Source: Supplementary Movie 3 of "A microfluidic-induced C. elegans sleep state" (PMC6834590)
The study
The authors confine adult C. elegans in microfluidic chambers, track movement and neural activity, and ask how animals switch between active and quiescent periods and what the surroundings do to this.

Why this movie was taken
It is part of the stimulus tests on quiescent animals. A day 1 adult (wild-type N2) is partially immobilised in a 50 µm-wide chamber; filming was started once the animal was judged by eye to be quiescent. Bottom: background-subtracted video of the worm, no fluorescent marker; the white outlines appear to be the chamber walls (not labelled). Top: normalised activity (0 to 1, green), from pixel changes between consecutive frames; the whole trace is drawn from the start and a vertical white line marks the current time. The red dashed line appears to be the sleep threshold. The blue bar marks a 5 s pulse of 460 nm light, given 30 s into a 60 s recording at 10 fps. Playback 2X; time bar 5 s; no length scale bar.

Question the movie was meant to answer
Does a blue light pulse affect the movement of a quiescent worm, and if so, when and how?

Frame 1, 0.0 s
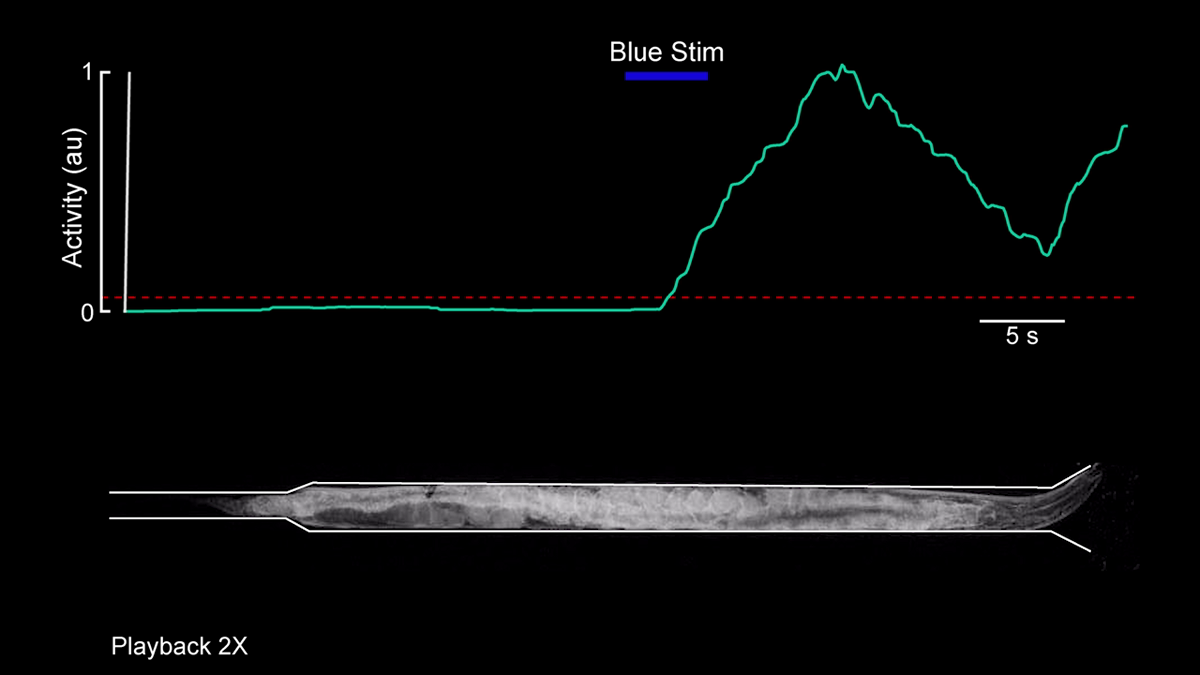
The system is a neuromuscular circuit in an adult C. elegans, held in a channel that restricts but does not abolish bending. Body-wall muscles on the two sides normally contract in alternation, driven by excitatory cholinergic and inhibitory GABAergic motor neurons under command interneurons. In other work, sleep-promoting neurons such as RIS and ALA release neuropeptides that quiet this system, while sensory input can still rouse it. Short-wavelength light is aversive to worms, which have no eyes: escape depends mainly on LITE-1, with the interneuron AVG as its chief site and smaller roles for sensory neurons, whereas GUR-3 sits in pharyngeal neurons and mainly helps light stop pumping (PMC12135013). The 5 s, 460 nm pulse therefore tests whether a quiescent wild-type animal stays responsive.

The worm is now quiescent by the movement criterion: the time cursor is at the start, where activity is near zero and below the probable sleep threshold. One still cannot show immobility, but the pre-drawn trace stays low until the pulse, so the animal makes little movement throughout the baseline. Its trunk fills the chamber, one tapered end, probably the tail, lies in the narrow channel, and the other, probably the head, bends against the flared opening. That bend may be a held posture or passive confinement. Low motion alone cannot separate sleep from restrained inactivity; rapid arousal by light would show reversibility.

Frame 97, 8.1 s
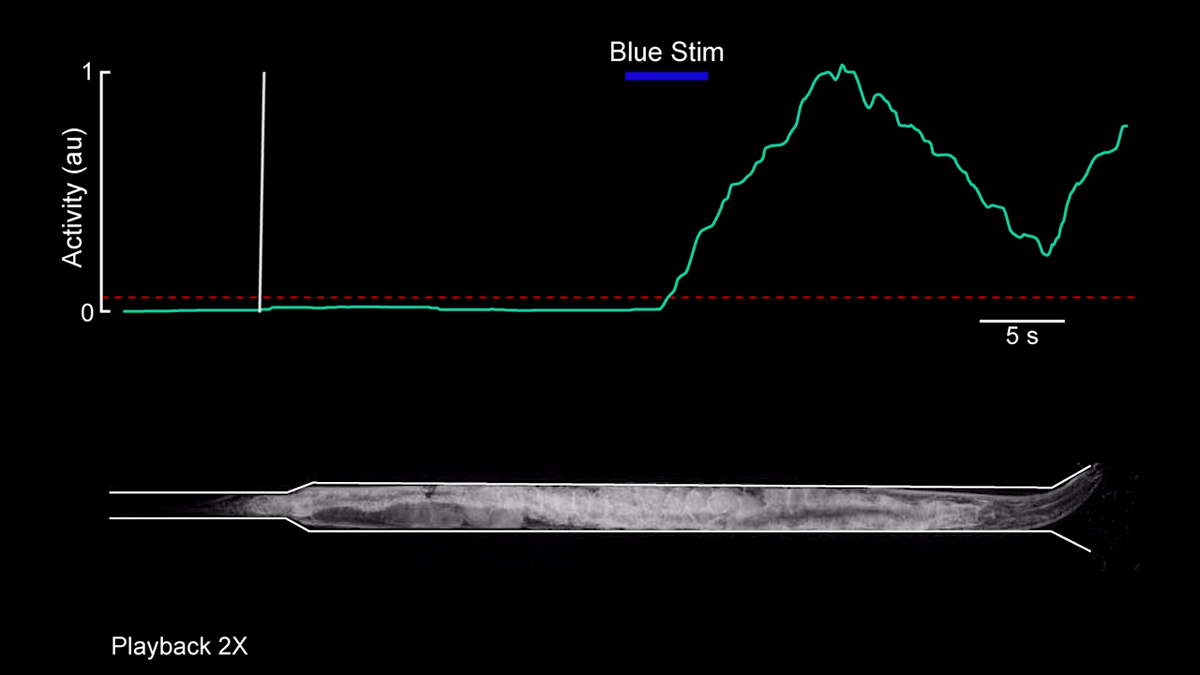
The worm stays quiescent through these first 8 s, so its motor circuit is not driving body-wall muscle into a locomotor bend. The trunk keeps its place in the chamber, the probable head holds the same curve against the flared opening, and activity stays near zero, well below the probable sleep threshold. Slight differences in the tail half and in the internal texture are too small to count as a movement bout.

The unchanged head posture fits low, steady muscle output, with the walls probably helping to hold the curve. In other work, quiescent worms also show reduced motor and interneuron activity, but no neurons are reported here, so inhibition by sleep neurons such as RIS remains a guess. Calm wakefulness under confinement would look much the same. The light has not yet come on, so this stillness serves as the worm's own unstimulated baseline.

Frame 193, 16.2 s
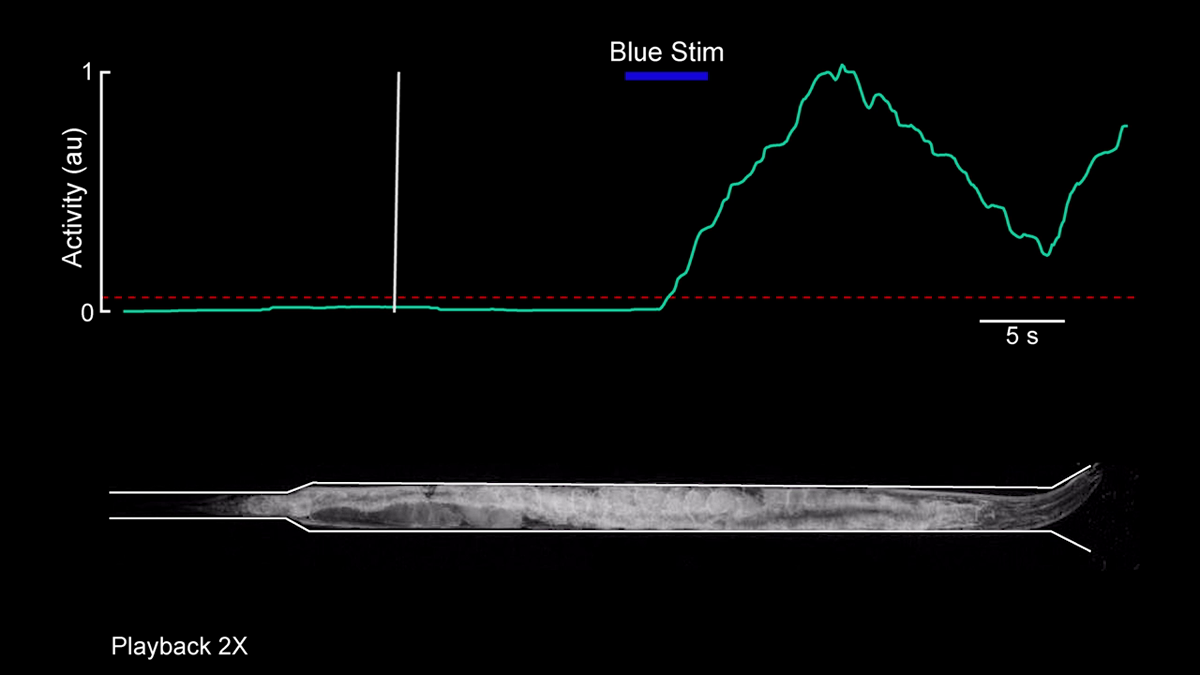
The worm stays quiescent as a whole, but its tail is not perfectly still: the tail tip and the posterior body behind the dark region twitch at about 8 to 9.5 s and again at about 12 to 13.5 s. Each time the thin tail flicks between the walls of the narrow channel and the posterior trunk shifts by about a micrometre or less, while the probable head keeps its curve against the flared opening and the trunk keeps its place. Posterior muscle probably contracts weakly and briefly; nothing here reports its motor neurons.

Activity registers both twitches as small steps, the first to about 0.017 and the second to about 0.02, a third of the probable sleep threshold. It then stays raised although the worm is still again, which suggests a running average that spreads brief events rather than sustained muscle activity.

Neither twitch spreads into a body bend, so local contraction does not recruit the locomotor circuit. In other work, sleeping adults also make momentary twitches that do not end the sleep state (PMC7939084). Stillness of the head and trunk for 16 s makes a short pause between bends less likely, although restrained wakefulness is still possible.

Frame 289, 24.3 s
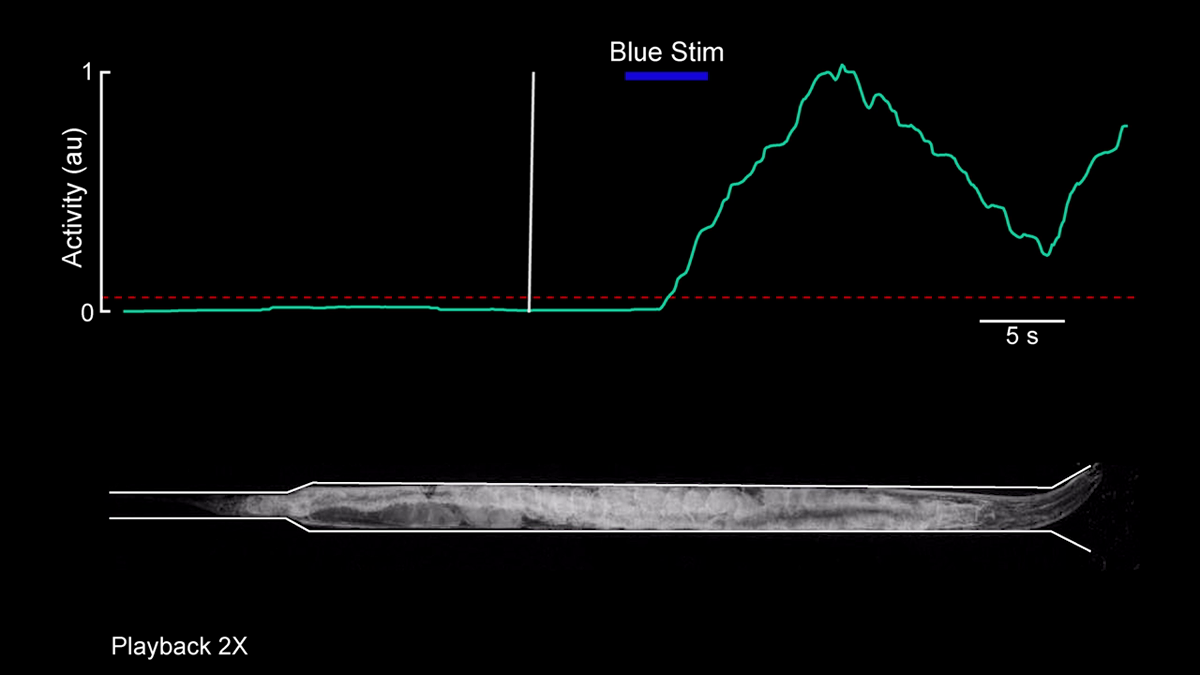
The worm remains quiescent, with no body-wall contraction strong enough to bend or shift it: the probable head keeps its curve against the flared opening and the trunk holds its place through 24 s. Only a faint tail movement appears near 22 s, weaker than the earlier flicks.

Activity drops near 18.8 s and again near 23 s, although no posture changes then. Each drop comes about 10 s after one of the earlier tail twitches, so those events are probably leaving a trailing average of about that length; the drops do not report muscle relaxing at those moments.

The twitches did not lead to wider movement, since about 10 s of near-stillness followed. Active inhibition by sleep neurons could explain such stability, but so could low arousal or restraint by the walls. With about 6 s left before the light, the worm shows no build-up towards spontaneous waking, so a movement bout locked to the pulse would be hard to put down to a rise already under way.

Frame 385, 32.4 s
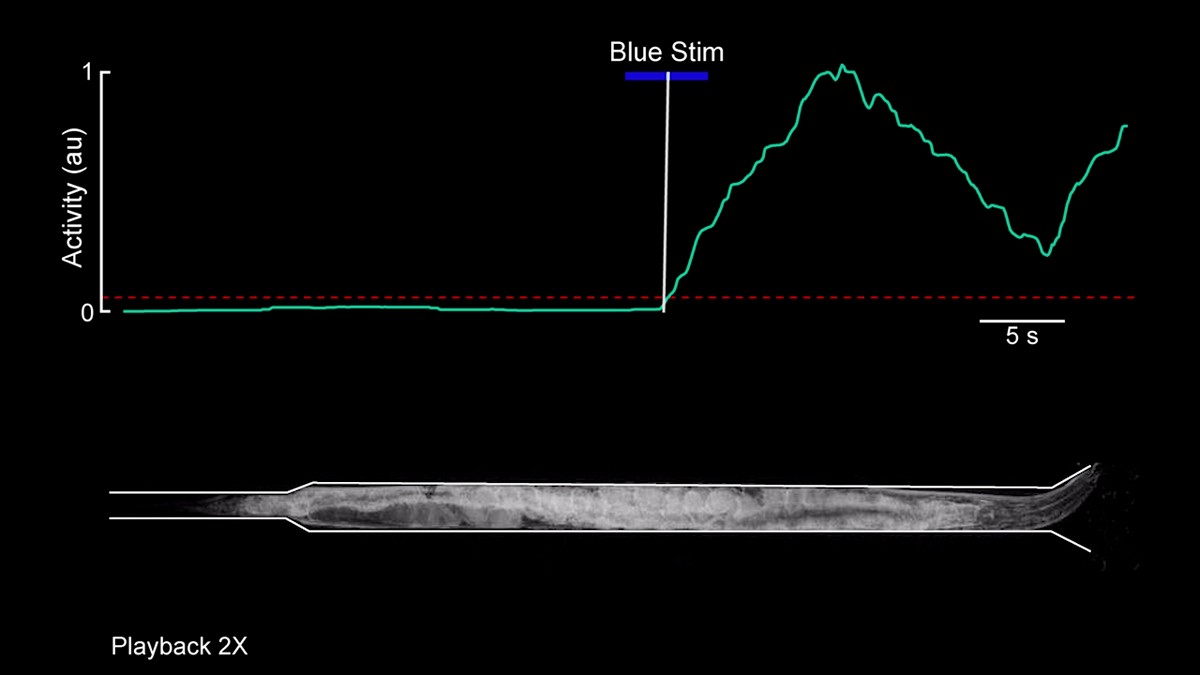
The worm is at the start of its response to light: after about 30 s of quiescence and just over 2 s of blue light, the head is only beginning to unbend, its tip shifting slightly along the opening while the trunk holds its place. Activity turns sharply upward about 2 s into the pulse, still below the probable sleep threshold in this frame.

A much smaller event comes first. Between about 30.2 and 30.8 s the tail and posterior body twitch, and activity takes a minute step. The change is concentrated in the posterior, so a twitch is more likely than an effect of the lamp, although the whole image also dims by about 1% at light onset. The worm made larger tail twitches without light during the baseline, so this one cannot be credited to the light.

The head movement is therefore the first convincing response. In other work, sleeping adults took about 6 s to react to an aversive chemical that awake ones answered in under 1 s (PMC7939084), so a delay of seconds could reflect a raised arousal threshold; slow build-up of LITE-1 signalling is another guess. Onset during the light, after a quiet baseline, favours evoked arousal, though one trial cannot exclude coincidental waking.

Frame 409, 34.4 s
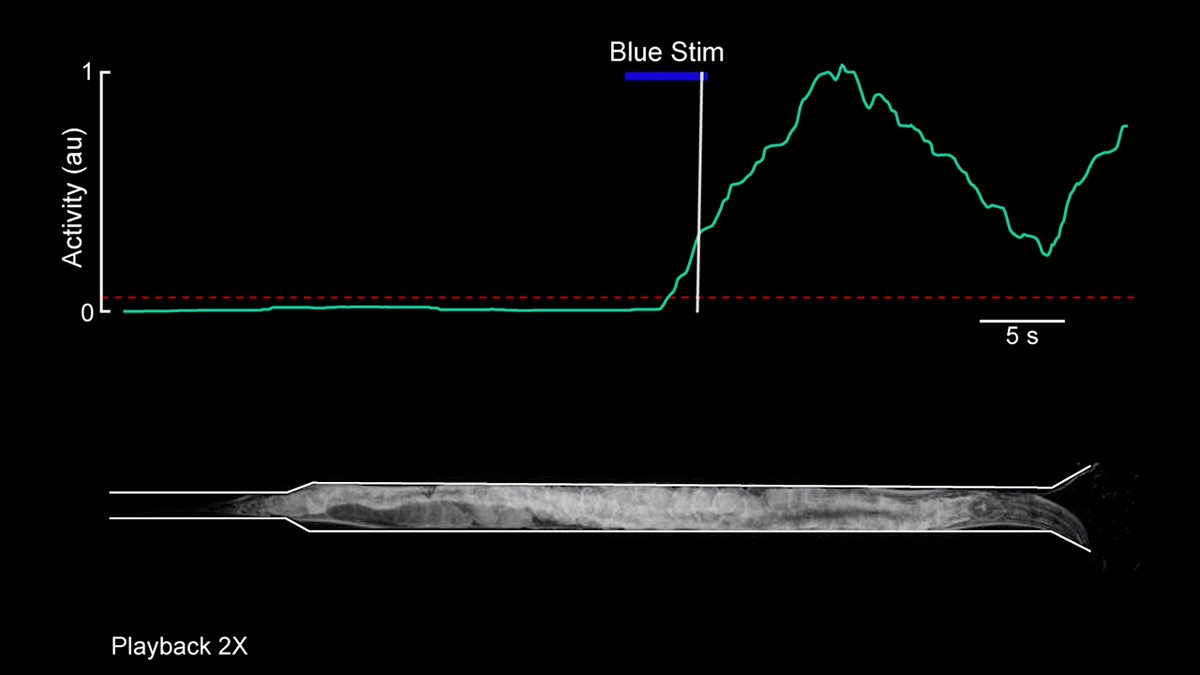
The worm has now roused while the light is still on: its motor circuit drives a full head swing, then a headward shift of the body behind it. The probable head leaves its long-held curve, is nearly straight by about 33 s, has crossed the midline by about 33.5 s, and lies bent against the opposite side of the opening by 34.4 s. That reversal implies that muscle on the newly concave side contracts as the other side relaxes, probably through cholinergic excitation paired with GABAergic inhibition. The walls therefore did not fix the earlier posture.

The pharyngeal region draws back by about 10 µm during the swing. In the last 0.7 s the tail, posterior body and mid-trunk all move headward, by roughly 10 to 15 µm, while the front of the trunk hardly does. The body is thus shortening mainly in its front half, between a pulled-back pharynx and an advancing rear. This could be the start of forward drive, or a general contraction evoked by the light; one pull cannot settle which.

Activity crosses the probable sleep threshold within about half a second of its upturn, and climbs to about a third of maximum. The quiescence was rapidly reversible, as sleep requires, but restful wakefulness would be too.

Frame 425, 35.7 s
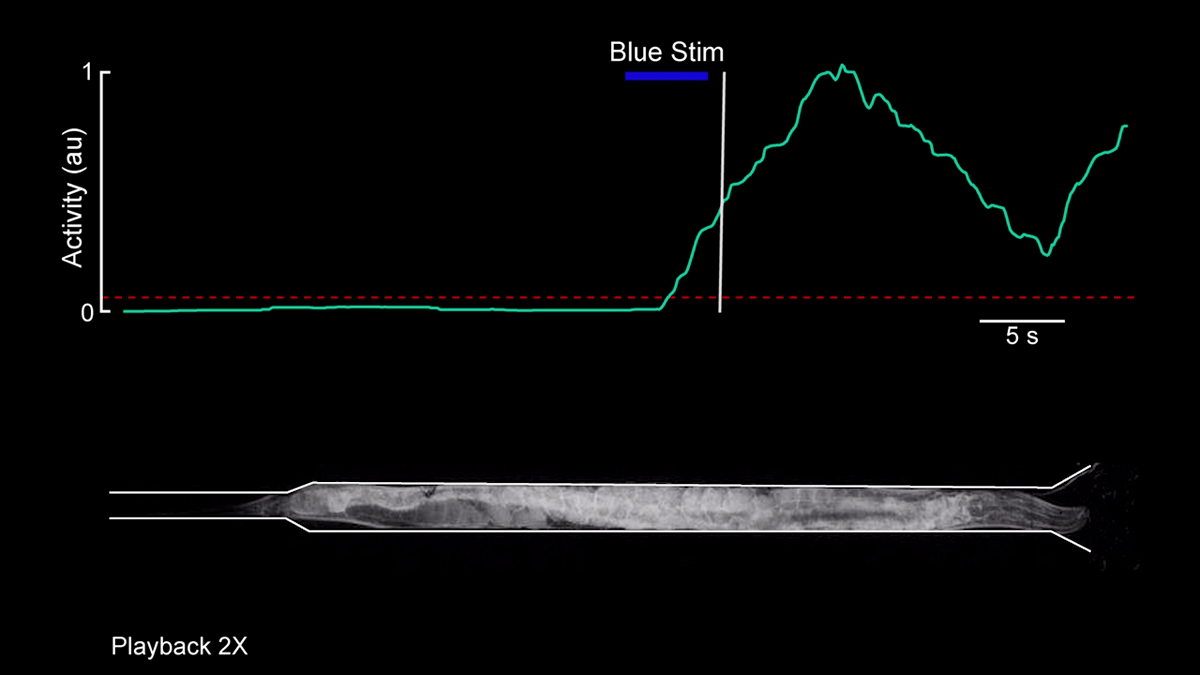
The worm stays roused as the light ends: its head muscles hold the new bend for about 0.7 s, then swing the head back to the midline by 35.7 s, with the tip already curling beyond it. The return falls at or just after light-off at 35 s, so movement outlasts the pulse. Muscle on the concave side is probably relaxing while the opposite side contracts, the alternation that drives bending.

Meanwhile the posterior body and mid-trunk travel headward by another 13 to 17 µm, most of it while the head is still held, and the front of the trunk by about half as much. The pharynx does not advance with them, so the body in between is compressed. The rear half keeps its own length as it moves, which favours a forward drive pushing or pulling it against a head that stays put, rather than local shortening of the tail region.

Activity flattens briefly during the held bend, then climbs to just over 0.4 of maximum as the head swings. If the trace is a running average, its slope shows current movement better than its height. Lingering photoreceptor signalling or a self-sustaining aroused state could each explain the persistence.

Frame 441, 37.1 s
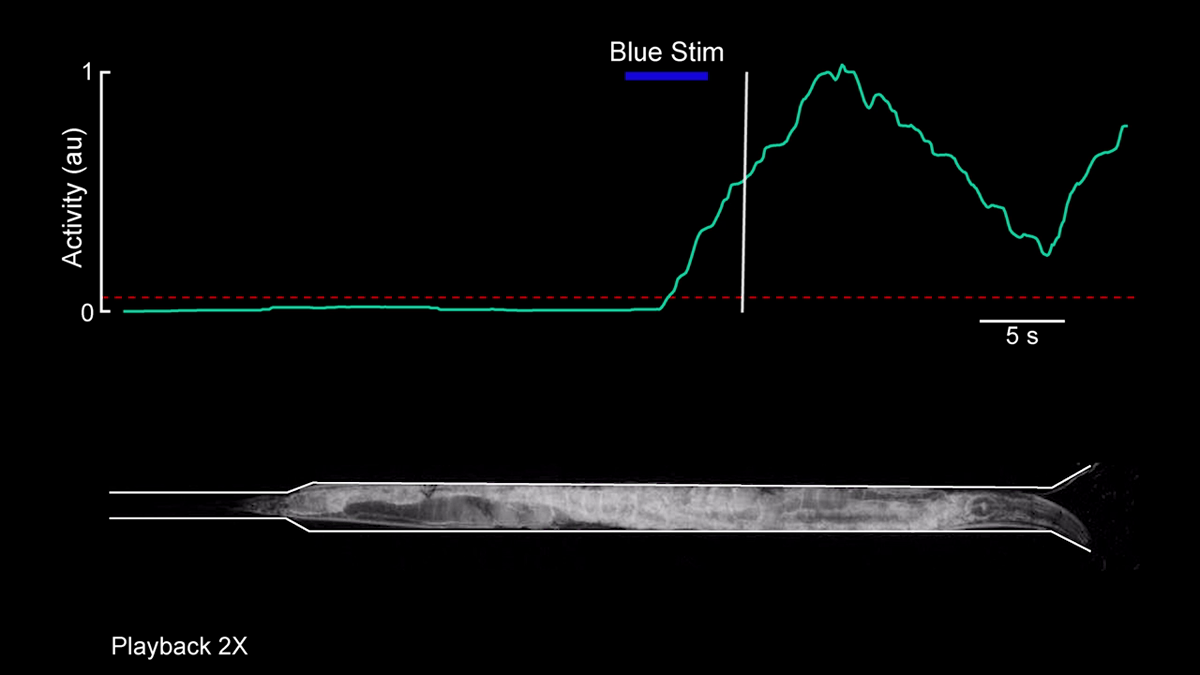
The worm keeps moving without the light: in the 2 s after the pulse, its motor circuit drives another head swing and a quick bend of the posterior body. The head, at the midline with its tip curled the other way at 35.7 s, swings back by about 36.3 s to the side it held before light-off, and stays there until 37.1 s. This supports renewed alternation between opposing head muscles, rather than one startle contraction followed by passive relaxation.

Over the same second the posterior body crosses the chamber to the opposite wall and then returns, so dorsal and ventral muscle there are probably alternating too. The posterior and mid-trunk gain a further 5 µm or so headward, keeping what they had already gained. A rounded structure with a central spot, probably the terminal bulb of the pharynx, is clear just behind the head bend, which strengthens the head assignment. It shifts only a few micrometres, so the head end is still not travelling.

Activity rises past half of maximum during the swing, then climbs more slowly during the hold. Persistence fits a lasting aroused state, although slow photoreceptor recovery could still contribute.

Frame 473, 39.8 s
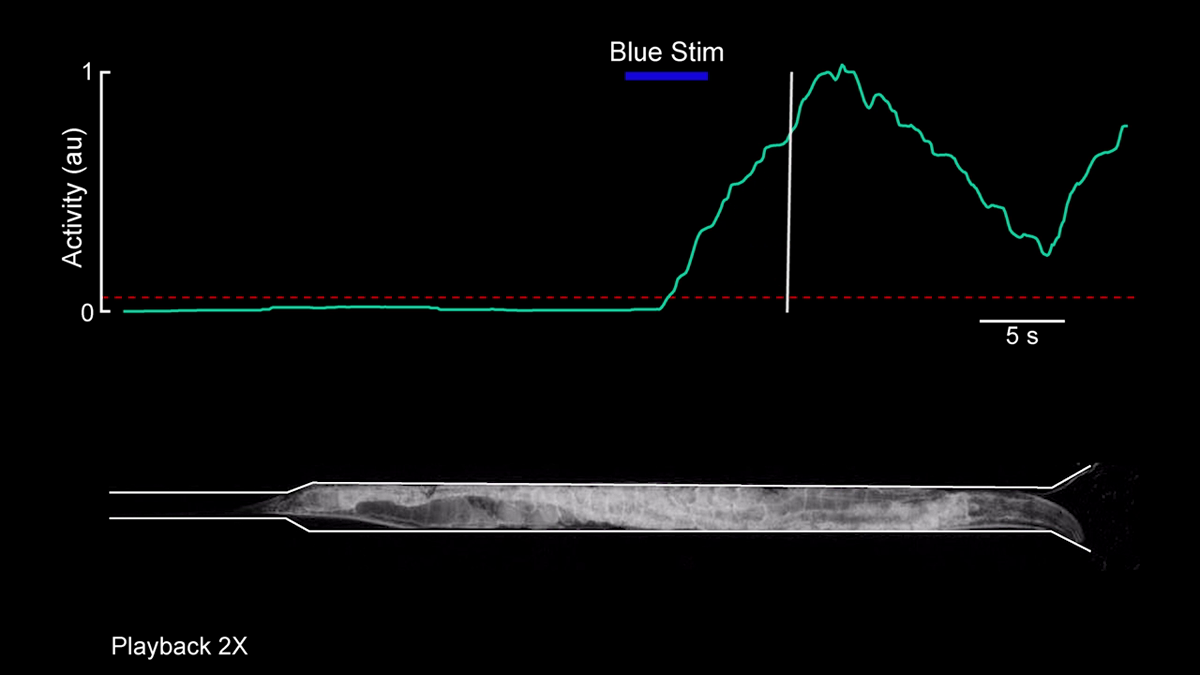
The worm sustains its arousal almost 5 s after light-off, as the head completes another cycle of bending. From its held curve at 37.1 s, the head reaches the midline with its tip leading by about 37.7 s, is fully bent the other way by about 38.3 s, and is back on the original side by about 39 s. Repeated reversals favour an active motor pattern with alternating opposing head muscles over the fading of one startle contraction.

In the last stretch the head curls more tightly and its tip draws back slightly. Over the whole interval the posterior body and mid-trunk gain about 5 µm more headward and the tail follows; together they now lie roughly 40 µm ahead of where they were before the response. The terminal bulb has not gone forward, so the front trunk takes up the difference by shortening. The rear is thus advancing without the animal leaving the chamber. The bulb loses clarity, perhaps because the body rolls or changes focus.

Activity nearly plateaus between 38.4 and 39.4 s, then climbs to about three-quarters of maximum. Smoothing could hide the exact timing of each swing. Persistence could reflect continuing arousal or slow sensory recovery.

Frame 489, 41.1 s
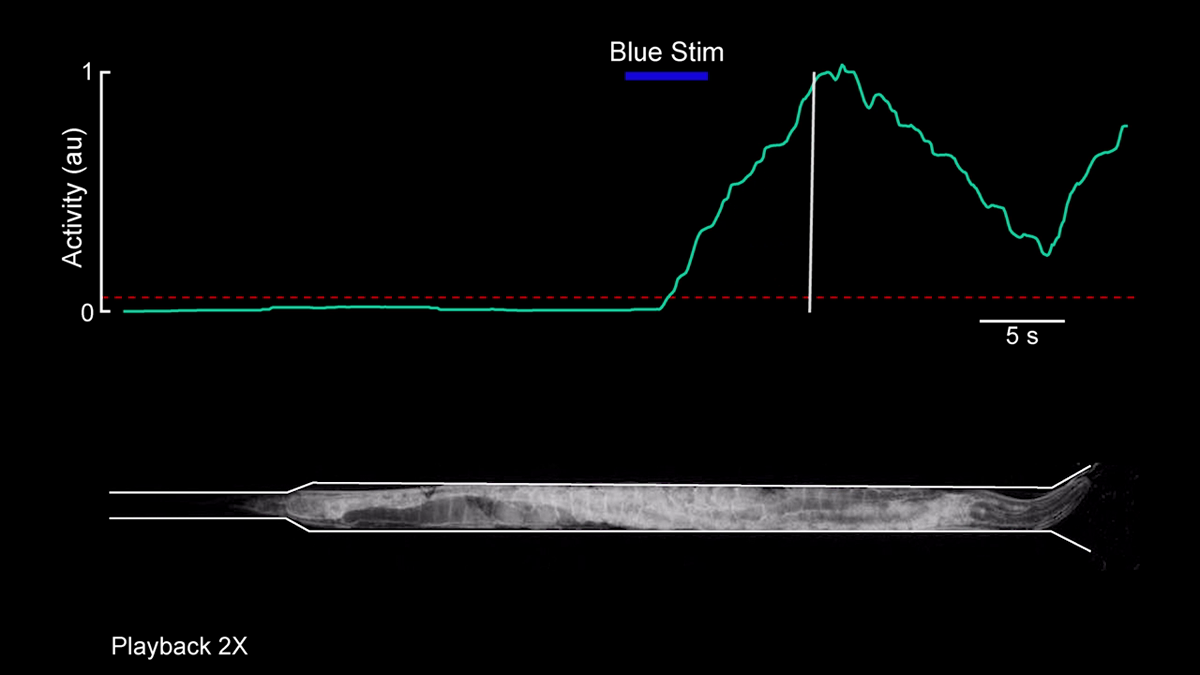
The worm stays aroused 6 s after light-off, and its head completes another half-cycle of bending. The head unbends to nearly straight by about 40.3 s, then curves against the opposite side of the opening by 41.1 s, so opposing head muscles are probably still alternating.

The posterior body bends at the same time: it leaves one wall for the other by 41.1 s, and the hindmost part slides about 10 µm back toward the narrow channel. The rest of the posterior and the mid-trunk give back only 1 to 2 µm, so almost all of their headward gain is kept. A bend reversing near the tail, with some elastic recoil there, explains this better than a general relaxation of the earlier shortening, and it does not weaken the case for forward drive.

Activity reaches just over 0.9 of maximum, but this need not mean stronger movement. The drawn trace peaks roughly 10 s after its upturn, as expected if a trailing average of that length is filling with movement. Sustained arousal explains the climb without a growing response.

